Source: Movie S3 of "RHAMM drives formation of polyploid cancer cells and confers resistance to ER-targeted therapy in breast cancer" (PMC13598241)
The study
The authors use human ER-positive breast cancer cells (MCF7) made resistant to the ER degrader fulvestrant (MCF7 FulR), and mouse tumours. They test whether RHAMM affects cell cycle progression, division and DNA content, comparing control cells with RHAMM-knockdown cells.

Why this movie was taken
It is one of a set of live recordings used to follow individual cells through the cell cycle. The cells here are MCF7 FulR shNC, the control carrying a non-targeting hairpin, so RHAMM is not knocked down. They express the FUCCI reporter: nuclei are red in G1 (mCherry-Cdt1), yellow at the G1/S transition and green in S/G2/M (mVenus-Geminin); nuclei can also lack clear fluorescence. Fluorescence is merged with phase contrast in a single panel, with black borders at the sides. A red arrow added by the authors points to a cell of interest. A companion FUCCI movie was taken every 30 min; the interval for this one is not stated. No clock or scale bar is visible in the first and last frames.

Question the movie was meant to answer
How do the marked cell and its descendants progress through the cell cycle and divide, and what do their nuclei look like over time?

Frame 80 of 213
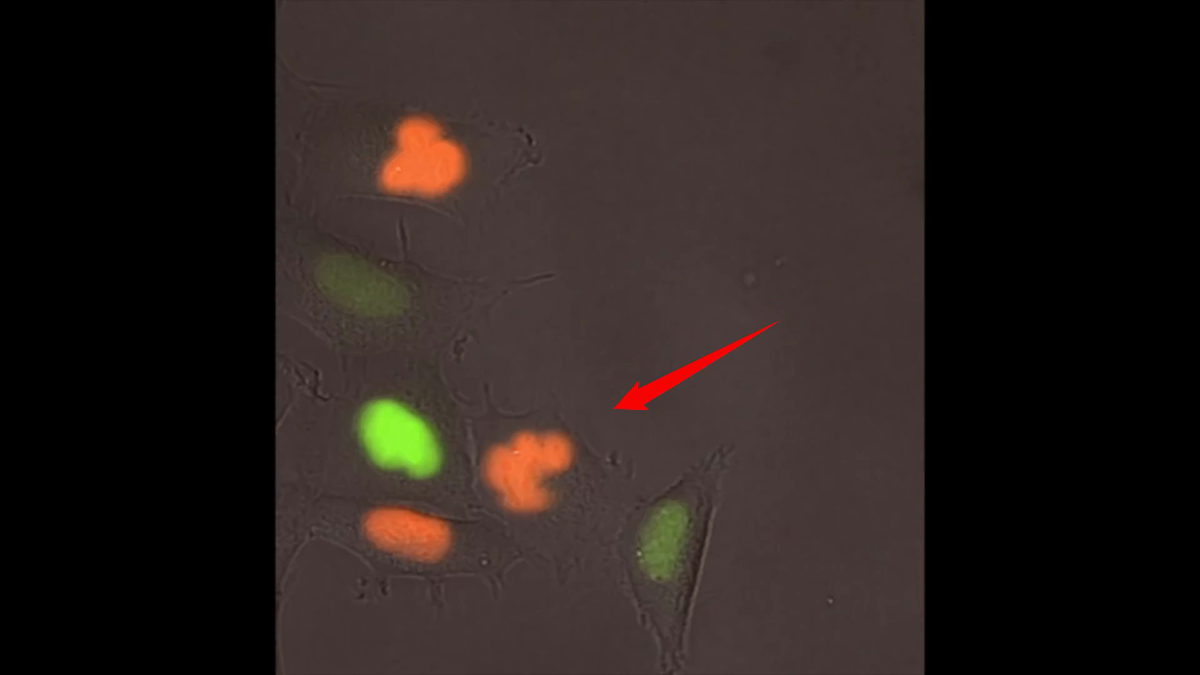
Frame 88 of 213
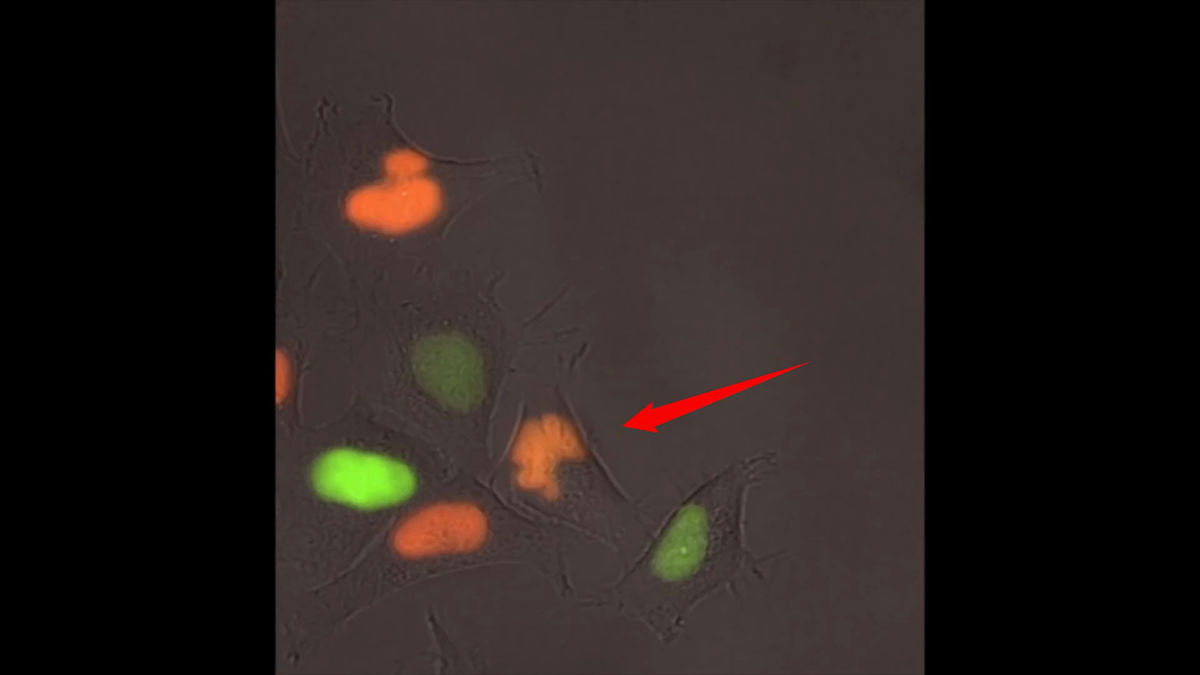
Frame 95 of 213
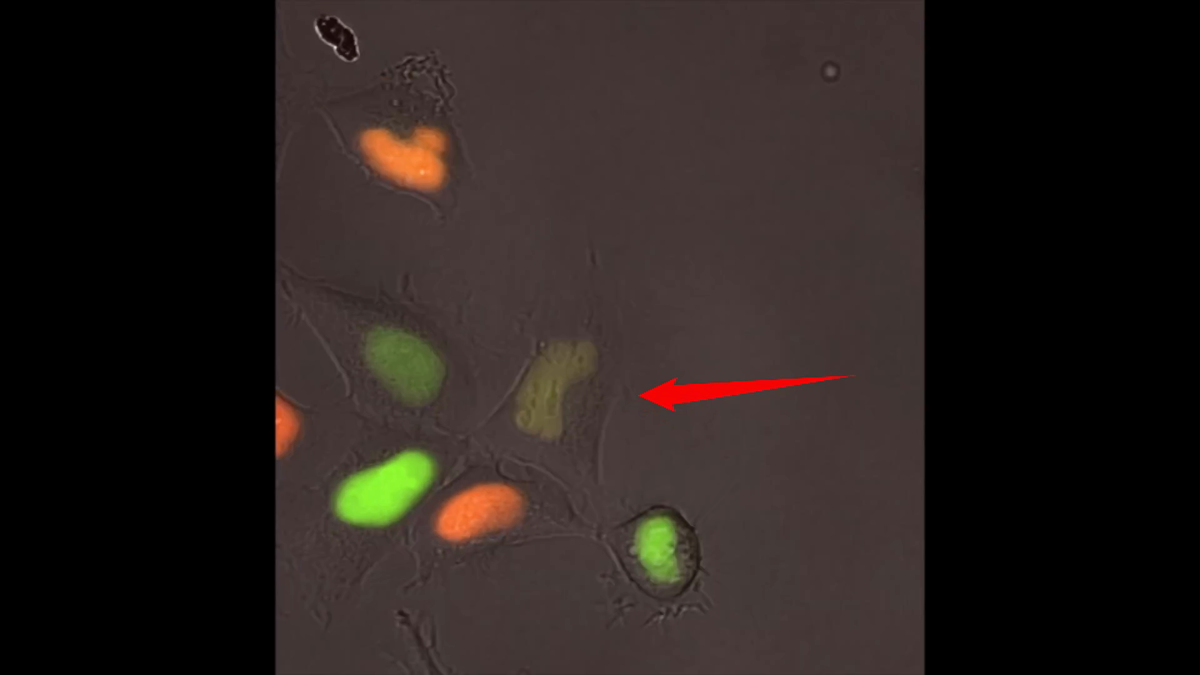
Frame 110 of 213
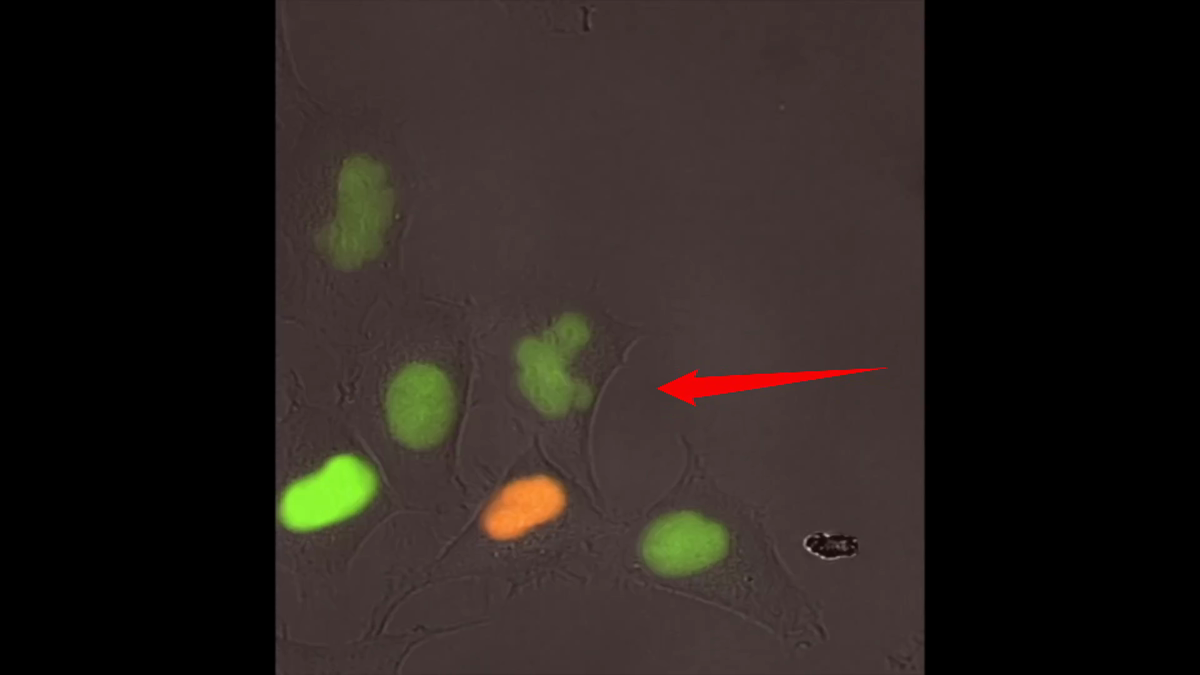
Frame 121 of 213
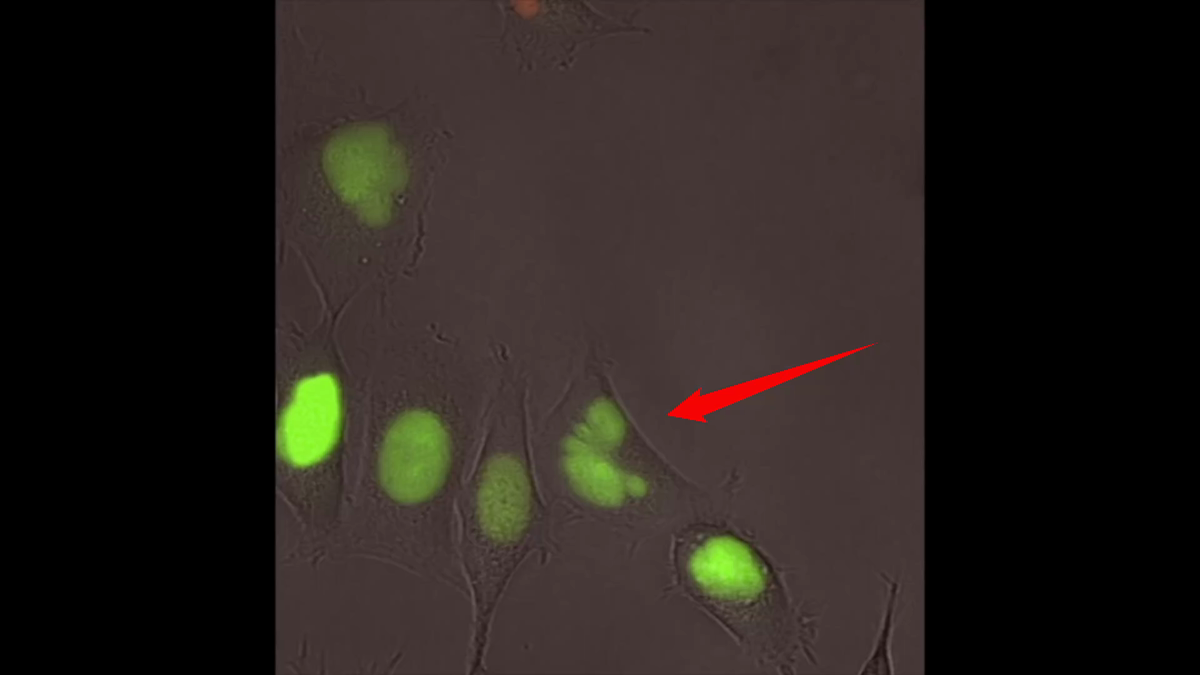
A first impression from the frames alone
One cell stays in S/G2 far longer than its neighbours and never divides in the movie. This cell reaches Geminin alone at about 79-80 and can be followed to 211 with a Geminin-positive, bounded nucleus, so S/G2 lasts at least about 130 frames. The middle neighbour switched at nearly the same time and divides by 170 (about 90 frames). The arrowed cell needs about 100 frames (103 to 200-204). Geminin is already bright by 115, so slow reporter gain alone does not explain the delay. Inference: a long S phase, a G2 checkpoint delay from replication stress or DNA damage, or a cell heading for endoreplication. It is also the most isolated cell and contracts repeatedly, so weak adhesion or low contact might contribute. The earlier notes describe its contractions but not this duration.

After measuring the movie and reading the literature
One edge cell is slow, but not unique
A lone cell at the edge of the group stays in the DNA-copying and pre-division stage longer than the three neighbours that could be timed from start to finish, but two cells in another control movie wait about as long, so it may simply be a slow cell cut off by the end of the clip; the cause is untested.

Two things are missing and should be said first. There is no population of S/G2 lengths, and no DNA or damage marker, so neither 'abnormal' nor any cause can be tested here. Main Fig. 3 could not be opened.

What is seen is solid. The file has 55 different images, each held for several frames. The edge nucleus turns from mixed red and green to green between images 18 and 19 and stays green and bounded to the last image, at least 36 steps. The supposed tracking gap is one cell sliding to the crop border and back. No mitotic image or second daughter appears.

In this movie 3 of 3 cells with a visible start and end are faster (24-25, 24-25 and 27-28 steps). Two more are open-ended, at least 24 and at least 27, so 'far longer than its neighbours' is only partly shown.

Other control movies pull both ways. In S4 both timed cells match: a rosette polyploid cell takes 35-36 steps and divides, and a single-nucleus neighbour is green for at least 39 without dividing. In S1, recorded every 30 min, a polyploid cell takes only 19-20. Overall 2 of 7 other control cells with a visible start reach 35 steps, 4 finish sooner, and 1 is censored. The duration is not unique but is not shown to be common.

The S3 and S4 intervals are unstated. Red returns at nearly the same rate per image in one daughter of each (32, 48, 60 against about 29, 46, 58 at 5, 8 and 10 images), so they probably share a clock. At the Methods interval of 30 min the edge cell's minimum is 18 h, against about 17-18 h in the authors' single DMSO example in Fig. S4L, whose marked cell looks large.

My reading, at about 65%, is a slow cell within the spread of this line, cut off by the end of the clip. A real S or G2 delay remains possible: the closest match with one nucleus also never divides. Endoreplication has no support, since Geminin stays, Cdt1 does not return and nuclear area stays within the pre-division range of the left cell, but area is not DNA content.

The paper already reports prolonged G2/M in control cells, citing Movies S1-S4, without describing this cell. Untreated MCF7 cycles range from 10 to 40 h. What remains new is one more slow cell, of low interest.

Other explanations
1. Delay in G2 or slow S phase from spontaneous damage or replication stress (about 28%). For: longest visible S/G2 in S3; 4 of 7 cells faster; the one single-nucleus match in S4 is also undivided. Against: no direct evidence; the S4 polyploid cell divides after 35-36 steps. Not excluded.
2. On the way to G2 exit and endoreplication (about 5%). For: drug-damaged MCF7 do this (PMC12871375). Against: Geminin does not fall, Cdt1 does not return, and area does not exceed the 5200-6200 px of the left cell before division. Area is not DNA content.
3. Isolation or weak adhesion (about 2% as main cause). For: edge position, contractions at images 24 and 54. Against: near-contact with the rosette cell in several images. Not testable with one cell.
4. Tracking swap or missed division: excluded.
5. Held or skipped frames: holds inflate frame counts about 3.9 fold but equally for all cells in S3; hours remain inferred.

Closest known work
Nearest: PMC13598241 (source; passages and Fig. S4L opened). Same: prolonged G2/M in control FulR cells and a control S/G2 of about 17 h. Left as new: only that one apparently single-nucleus neighbour in S3 stays green for at least 36 images.
PMC13082645 (passages opened): 479 control MCF7 cycles, median 24 h, SD 9 h, tails 10-40 h. Differs: no phase reporter.
PMC6423720 (passages opened): right-skewed phase durations and variable G2 in RPE, U2OS and H9; mean S 7.6-10.1 h, G2 3.4-4.0 h, so 18 h would be long in those lines.
PMC12871375 (passages opened): MCF7 leaving G2 to endocycle under drugs. Differs: drug damage, CDK sensors.
PMC5177773: search listing only.

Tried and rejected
Tracking break at f127-133: rejected. Endoreplication from nuclear area: no support, but not DNA content. Late Geminin intensity as a clock: dropped, display maximum. S1 small lobed green cell: green over at least images 20-48 (at least 28 steps) but becomes round and refractile by 43-47 and ends against the polyploid cell, so not counted. S2 timing: cuts not separable with the threshold used (101 apparent cuts). Main Fig. 3: unavailable. My first statement that the refuting condition was 'largely met' is withdrawn: 2 of 7 is not common.

